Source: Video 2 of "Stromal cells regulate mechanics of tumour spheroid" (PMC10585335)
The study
The authors embed multicellular lung cancer spheroids in collagen I gel with tracer beads, place a fibrin layer with or without stromal cells on top, and follow how the spheroids and the surrounding gel behave over about a day.

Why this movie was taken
It compares spheroids of A549, a human lung cancer line the authors call non-metastatic, under four conditions. Panels: top left, Control (fibrin layer without cells); top right, ECs (human umbilical vein endothelial cells); bottom left, NFs (normal human lung fibroblasts); bottom right, CAFs (human lung cancer-associated fibroblasts). The stromal cells sit in the separate layer above and do not touch the spheroid. Images look like transmitted-light (bright-field) views, in greyscale; the dark body in each panel is the spheroid, and the small dots are 4 µm beads that mark the collagen. The paper images with a 5x objective every 1 h. The printed clock runs from 02:00 to 24:00, read as hours:minutes. A scale bar is at bottom right; its length is not stated for this movie.

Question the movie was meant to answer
How do the spheroid, its edge and the surrounding beads behave over time, and does this differ between the four conditions?

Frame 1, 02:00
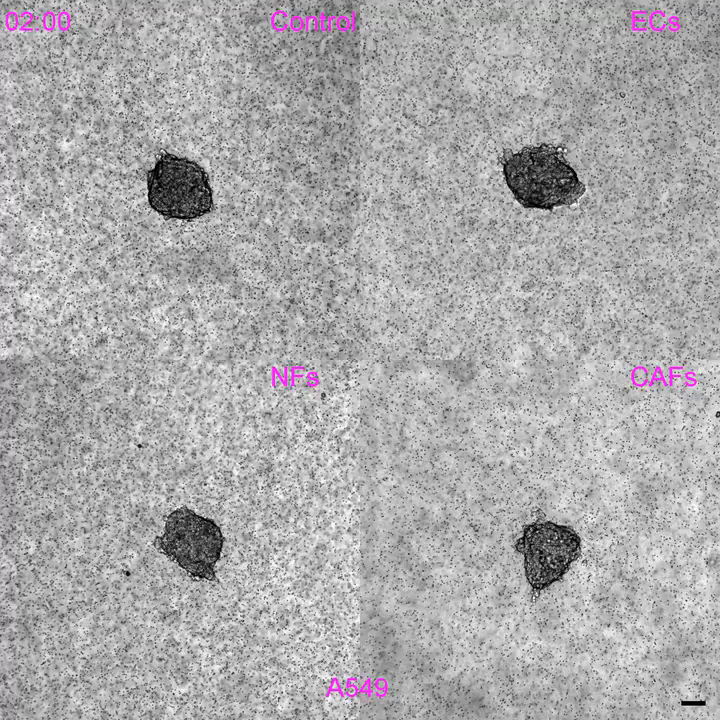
Each A549 spheroid is a clump of lung carcinoma cells held together by cell-cell adhesion and suspended in a collagen I network. In collagen gels generally, cells grip fibres through integrins and pull with actomyosin, so the embedded beads would report drag inward, or a push outward if the spheroid swells. Invading cells would extend protrusions and leave as strands or singly. Because the ECs, NFs or CAFs sit in a separate fibrin layer, they can influence the tumour cells only at a distance, through secreted factors or possibly through tension passed across the joined gels. The experiment asks whether either changes spheroid growth, invasion or pulling.

At 2 h, all four spheroids are compact and dense enough to block most of the light, and none has sent strands into the collagen. Their outlines are already irregular: the control is the smoothest, the EC and NF spheroids carry loosely attached rounded cells and small corners, and the CAF spheroid is roughly triangular with cell clusters at its tips. These bumps probably come from incomplete compaction or handling, so they are a starting difference rather than a stromal response. Beads lie scattered right up to each spheroid with no obvious clearing or crowding, but one frame cannot show whether the gel is already strained.

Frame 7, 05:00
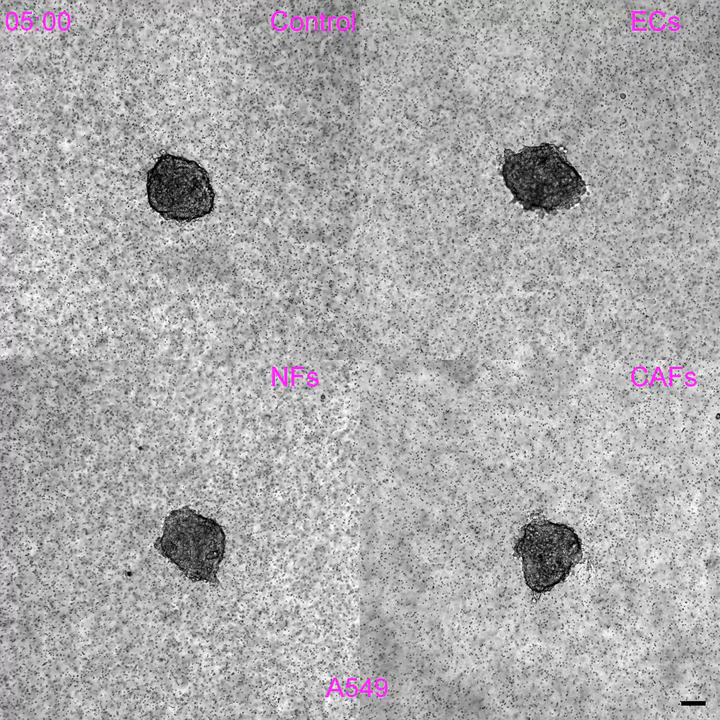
The A549 spheroids are already gripping the collagen: beads drift inward from all sides of each one, so the gel is being drawn toward them before any strand invades. Some 2.5 to 3 starting radii from the centre, the pull over these three hours amounts to about 3 to 4% of the starting radius for the control and NF spheroids and about 2% for the EC and CAF ones. It weakens with distance, as expected of a source at the spheroid rather than drift. In other tumour spheroids, cell contractility produces such an inward field (PMC7192581); gel settling could add to it.

Surface activity differs. The EC spheroid's lower margin sprouts short buds from about 3 h. The CAF spheroid puts out fine, hair-like extensions on one flank and its lower tip broadens. Both probably reflect actin-driven protrusions along fibres, although rounded cells or blebs could look similar in the EC case. No cell has clearly left.

The control spheroid pulls hard behind a nearly smooth rim, filling a notch beside its upper corner, where loose rounded bodies remain. The NF outline changes little. Any enlargement is slight, and one spheroid per condition leaves a stromal effect tentative.

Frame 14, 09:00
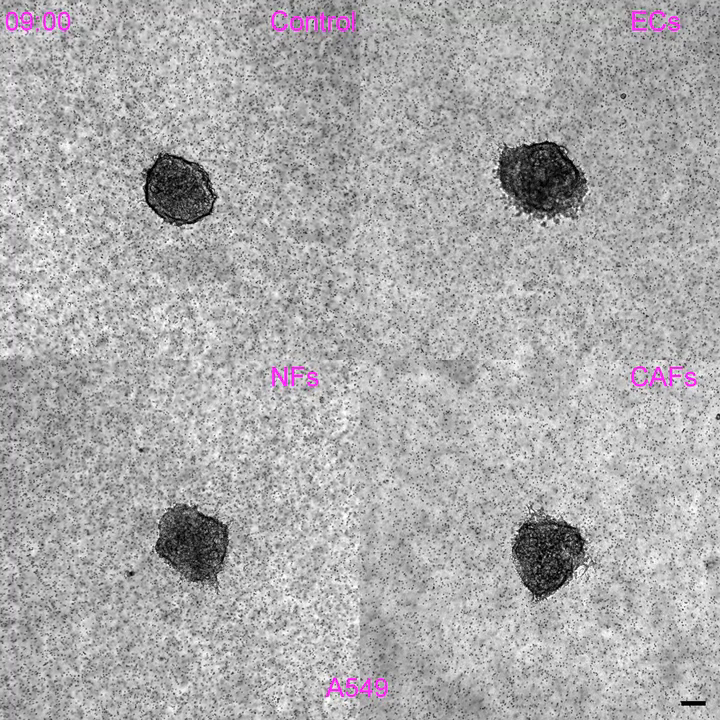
The A549 spheroids expand slowly while still drawing the surrounding collagen inward, so their outlines advance into gel that is moving toward them rather than being shoved away. The pull is now strongly unequal: over these four hours beads 2.5 to 3 starting radii out move in by about 4.5% of the starting radius around the control and NF spheroids, but only 1 to 1.5% around the EC and CAF ones. Two dark bodies near the NF spheroid shift toward it as well.

The CAF spheroid fills in its concave flank, and its fine extensions lengthen and fork at the upper and right margins. Such thin, branching shapes fit actin-driven protrusions feeling along fibres. The EC spheroid's lower buds multiply into a fringe of small rounded bodies, which makes blebbing or loosely held rounded cells more likely than the fibre-guided protrusions I favoured earlier.

The control enlarges slightly behind a mostly smooth rim, so neither expansion nor traction requires conspicuous protrusions. Division, cell swelling or loosening of the packed cells could each contribute to growth. The NF spheroid grows modestly and develops fine spikes at its lower tip. No strand or cell has clearly invaded far.

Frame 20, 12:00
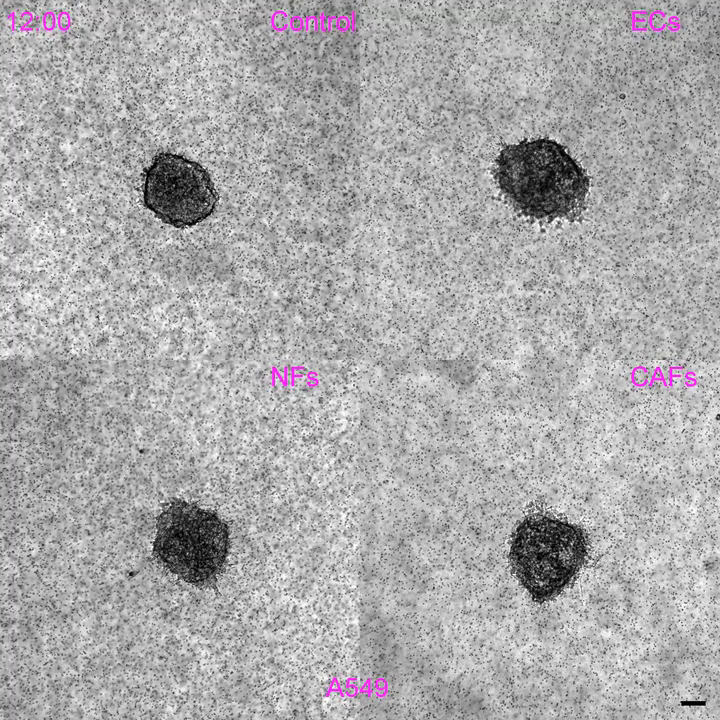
The A549 spheroids keep expanding as cohesive bodies, and in the stromal conditions surface activity spreads around more of the margin. The NF spheroid changes most in character: its angular outline fills out and short, fine projections now fringe much of it, so it has joined the protrusive group. Around the CAF spheroid, the separate forked extensions on top give way to a denser, shorter fringe as the body broadens. Edge cells probably extend and retract many actin-driven protrusions, and the mass may advance into the space they probed.

The EC spheroid also widens, but small rounded bodies persist at its lower edge without travelling far, which still fits blebbing or loosely held cells. The control grows only slightly and stays mostly smooth. Division could contribute to all this growth, with loosening at the rim adding to it where edges are rough.

The gel continues to be drawn inward, by about 3% of the starting radius in three hours around the control and NF spheroids and 1% or less around the EC and CAF ones. Visible protrusion is therefore a poor guide to pulling: the smoothest and the newly spiky spheroid draw the gel most. Starting shape still confounds the comparison.

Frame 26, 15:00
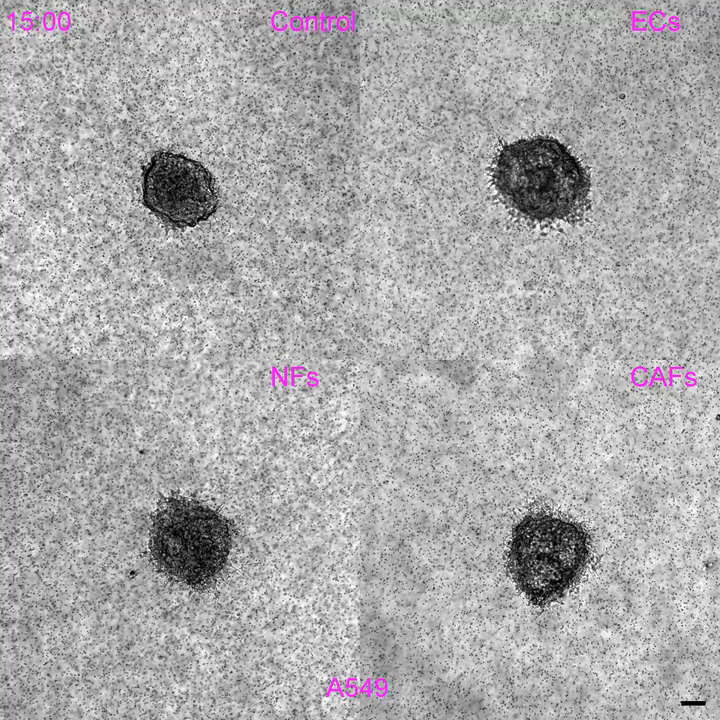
The A549 edge cells are now engaging the collagen around more of each rim, and the spheroids expand without breaking up. The NF spheroid changes most: its outline rounds out, and a dense fringe of fine radial spikes surrounds it. These are probably actin-driven protrusions gripping fibres. Similar spikes stand out on the EC spheroid's upper and side margins, while rounded bodies still line its lower edge, so blebbing or loosely held cells cannot be its only edge behaviour. The CAF spheroid's fringe thickens and its lower tip roughens. The control's lower margin also develops slight fuzz, so cells in the fibrin are not strictly required for protrusion.

As the NF fringe grows, the pull on its gel falls to about half that of the previous three hours, while the control keeps drawing beads in at about 1% of its starting radius per hour. NF edge cells may be shifting from hauling the gel to threading through it, or the strained collagen may have stiffened. The dark body beside the NF spheroid moves slightly toward it rather than being pushed away. Fine tapered streaks appear on this body at about 12 to 13 h, so it may be a lone cell rather than debris. No cell has clearly detached and travelled away.

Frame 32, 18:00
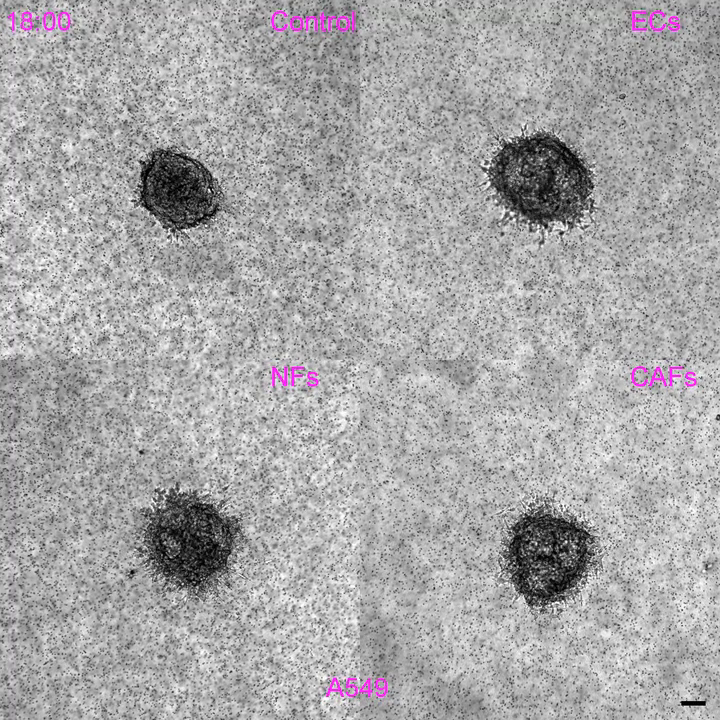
The A549 edge cells are shifting from short surface activity toward outward-directed extension into the collagen. In the EC condition, some rounded bodies along the lower margin give way to tapered, radial fingers, and new spikes rise on top. Loosely held cells have probably gained grip on the fibres and elongated, so persistent blebbing looks less likely than I suggested at 9 h. Most fingers are attached at their bases, which fits early invasion; one small rounded body below stands slightly apart, though a thin tether could be unresolved.

The NF spheroid widens as its fringe becomes longer and coarser, while the CAF spheroid fills out around its lower tip and becomes rounder within a dense halo of fine spikes. The control now bears distinct projections below and on one flank, strengthening the view that A549 cells can protrude without stromal cells, only less or later.

Beads around the control still move inward by about 2.5% of the starting radius in these three hours, so it combines steady traction with new protrusions. The NF pull has faded to about 1%, and the EC and CAF pulls to about half a percent. Outward spread with no outward bead motion implies that cells enter the network instead of displacing it.

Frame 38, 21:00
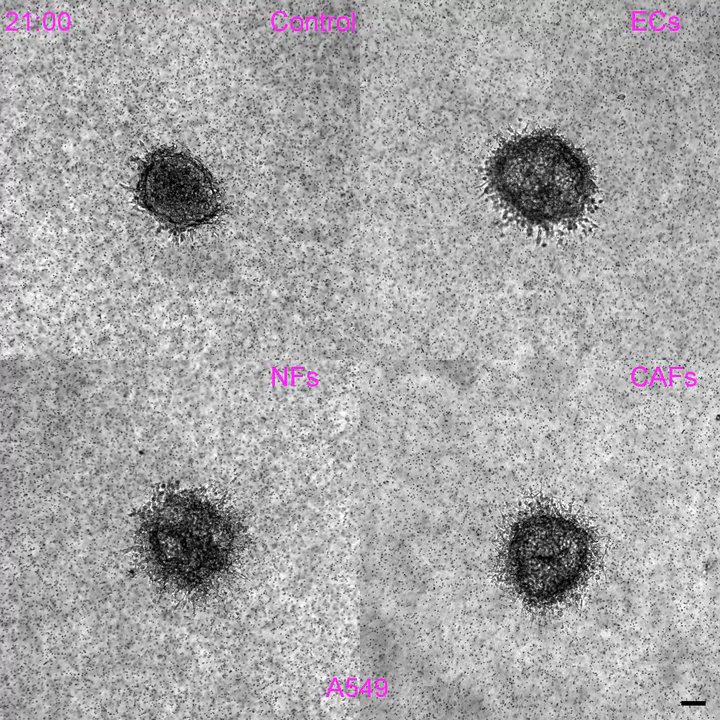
The A549 edge cells continue to push into the collagen while the spheroid cores stay cohesive, and the control is now catching up. Its upper flank and lower margin gain clear radial spikes, and its outer reach advances at least as far as any other in these three hours, so A549 cells evidently have their own protrusive programme. Stromal cells might hasten or strengthen it, but are not required.

Around the EC spheroid, several lower fingers now carry rounded heads on narrow stalks. My 18 h view that rounded bodies were giving way to tapered fingers was therefore too simple: cell bodies may be moving outward while still tethered, although bulbous, blebbing tips would look similar at this magnification.

The NF spheroid has the largest outline, with rounded cells along its upper edge and longer, fine spikes elsewhere. Its fringe now reaches the neighbouring dark body, which barely moves, favouring infiltration between fibres over bulk displacement of the gel. The CAF halo lengthens clearly while its dark core hardly grows.

The control gel still creeps inward by about 2.5% of the starting radius, whereas the pull around the other three is under 1%. Traction and spread have thus come apart. No cell has plainly escaped.

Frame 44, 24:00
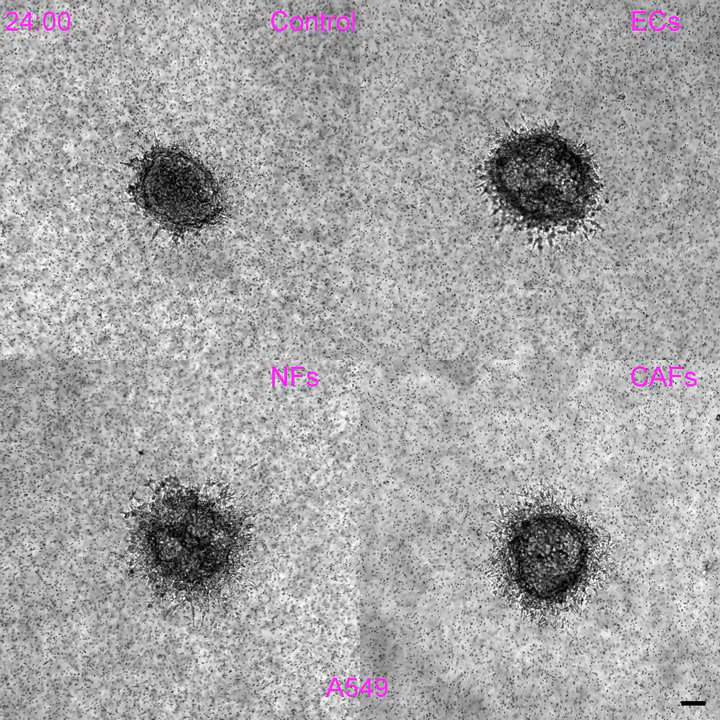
The A549 spheroids end the day in early invasion: edge cells reach further into the collagen while the bodies stay cohesive and grow only modestly. Around the CAF spheroid, the halo of spikes lengthens further as the dark core nearly keeps its size and the central crease fades, so protrusion, and probably some outward movement of rim cells, outpaces expansion of the mass.

The NF spheroid advances most. Its upper cell clusters separate into an uneven front, and long, fine extensions appear below, probably following fibres. Several rounded heads below the EC spheroid give way to tapered fingers, suggesting that cells switch between rounded and elongated shapes. One dark rounded body that sat at the EC rim at 21 h now lies just beyond it, the best candidate for a detaching cell, but a thin tether could be unresolved.

The control's fringe advances about as much as the EC and CAF fringes but remains the shortest, so stromal signals may boost an existing protrusive programme, though starting shape still confounds this. The control also still draws its gel inward, by about 2.4% of the starting radius, while the other three have almost stopped. Its poor spread is therefore not a failure to grip or pull.

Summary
Each A549 spheroid is a cohesive mass that pulls on the collagen while its edge cells gradually begin to explore it. Beads move inward around all four spheroids from the start, before much protrusion. Starting compact but unevenly shaped at 2 h, the EC and CAF spheroids showed edge activity by 5 h, as small buds and fine extensions respectively. The NF spheroid rounded out within a dense fringe between 9 and 15 h. The control enlarged behind a mostly smooth rim, showed slight fuzz at 15 h, distinct projections by 18 h and clear spikes by 21 h. From 18 to 24 h, fringes lengthened into fingers and spikes while the cores stayed intact, which fits early invasion. Edge cells probably use actin-driven protrusions and integrin grip on fibres; division and loosening of the packed cells could both enlarge the body. ECs, NFs and CAFs do not touch the spheroids, so any influence would have to travel as secreted signals or through the joined gels. The movie does not show which.

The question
The movie answers most of this for these four spheroids. All expand and become protrusive, with no unambiguous escape of cells. By 24 h the dark outline has grown about 2.9-fold in area for NFs, 2.5-fold for CAFs, 2.2-fold for ECs and 1.8-fold for the control, which keeps the shortest fringe. The beads follow another order. At 2.5 to 3 starting radii from the centre, total inward movement is about 21% of the starting radius for the control, 16% for NFs, 7% for ECs and 5% for CAFs. The control pulls almost steadily all day; the NF pull is strong until 12 h and then fades; the EC and CAF pulls are weak and mostly early. Spread without outward bead motion means the cells enter the gel rather than shove it aside. The control's own spikes show that stromal cells are not required. One spheroid per condition, with different starting shapes, cannot establish a stromal effect.

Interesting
1. Pulling and invading come apart: the control draws the gel most and spreads least, while the CAF spheroid pulls least and still spreads widely. Stromal cells might stiffen or pre-tension the gel from above, or edge cells might switch from hauling fibres to threading between them. In the same study's movie of another lung cancer line, SK-MES-1, the gel is also drawn in strongly in the control and hardly at all with NFs or CAFs, but strongly with ECs. High confidence in the inward motion in the image plane, low in its cause, since gel variation and vertical motion are uncontrolled. Track beads in three dimensions in replicate gels, with and without spheroids, and inhibit myosin II.

2. The EC spheroid carries rounded bodies below (9–15 h) and spikes above, then a mix of rounded heads and tapered fingers below by 18–24 h. A549 cells may switch between rounded and elongated migration, or local collagen may differ. Moderate confidence in the shapes, low in the switch. Image labelled membranes and actin alongside collagen, and inhibit ROCK or Rac.

3. The CAF core nearly keeps its size from 18 to 24 h while its halo lengthens. Protrusion may be separable from growth. Moderate confidence in the pattern. Label nuclei to tell cell bodies from processes, and block division.

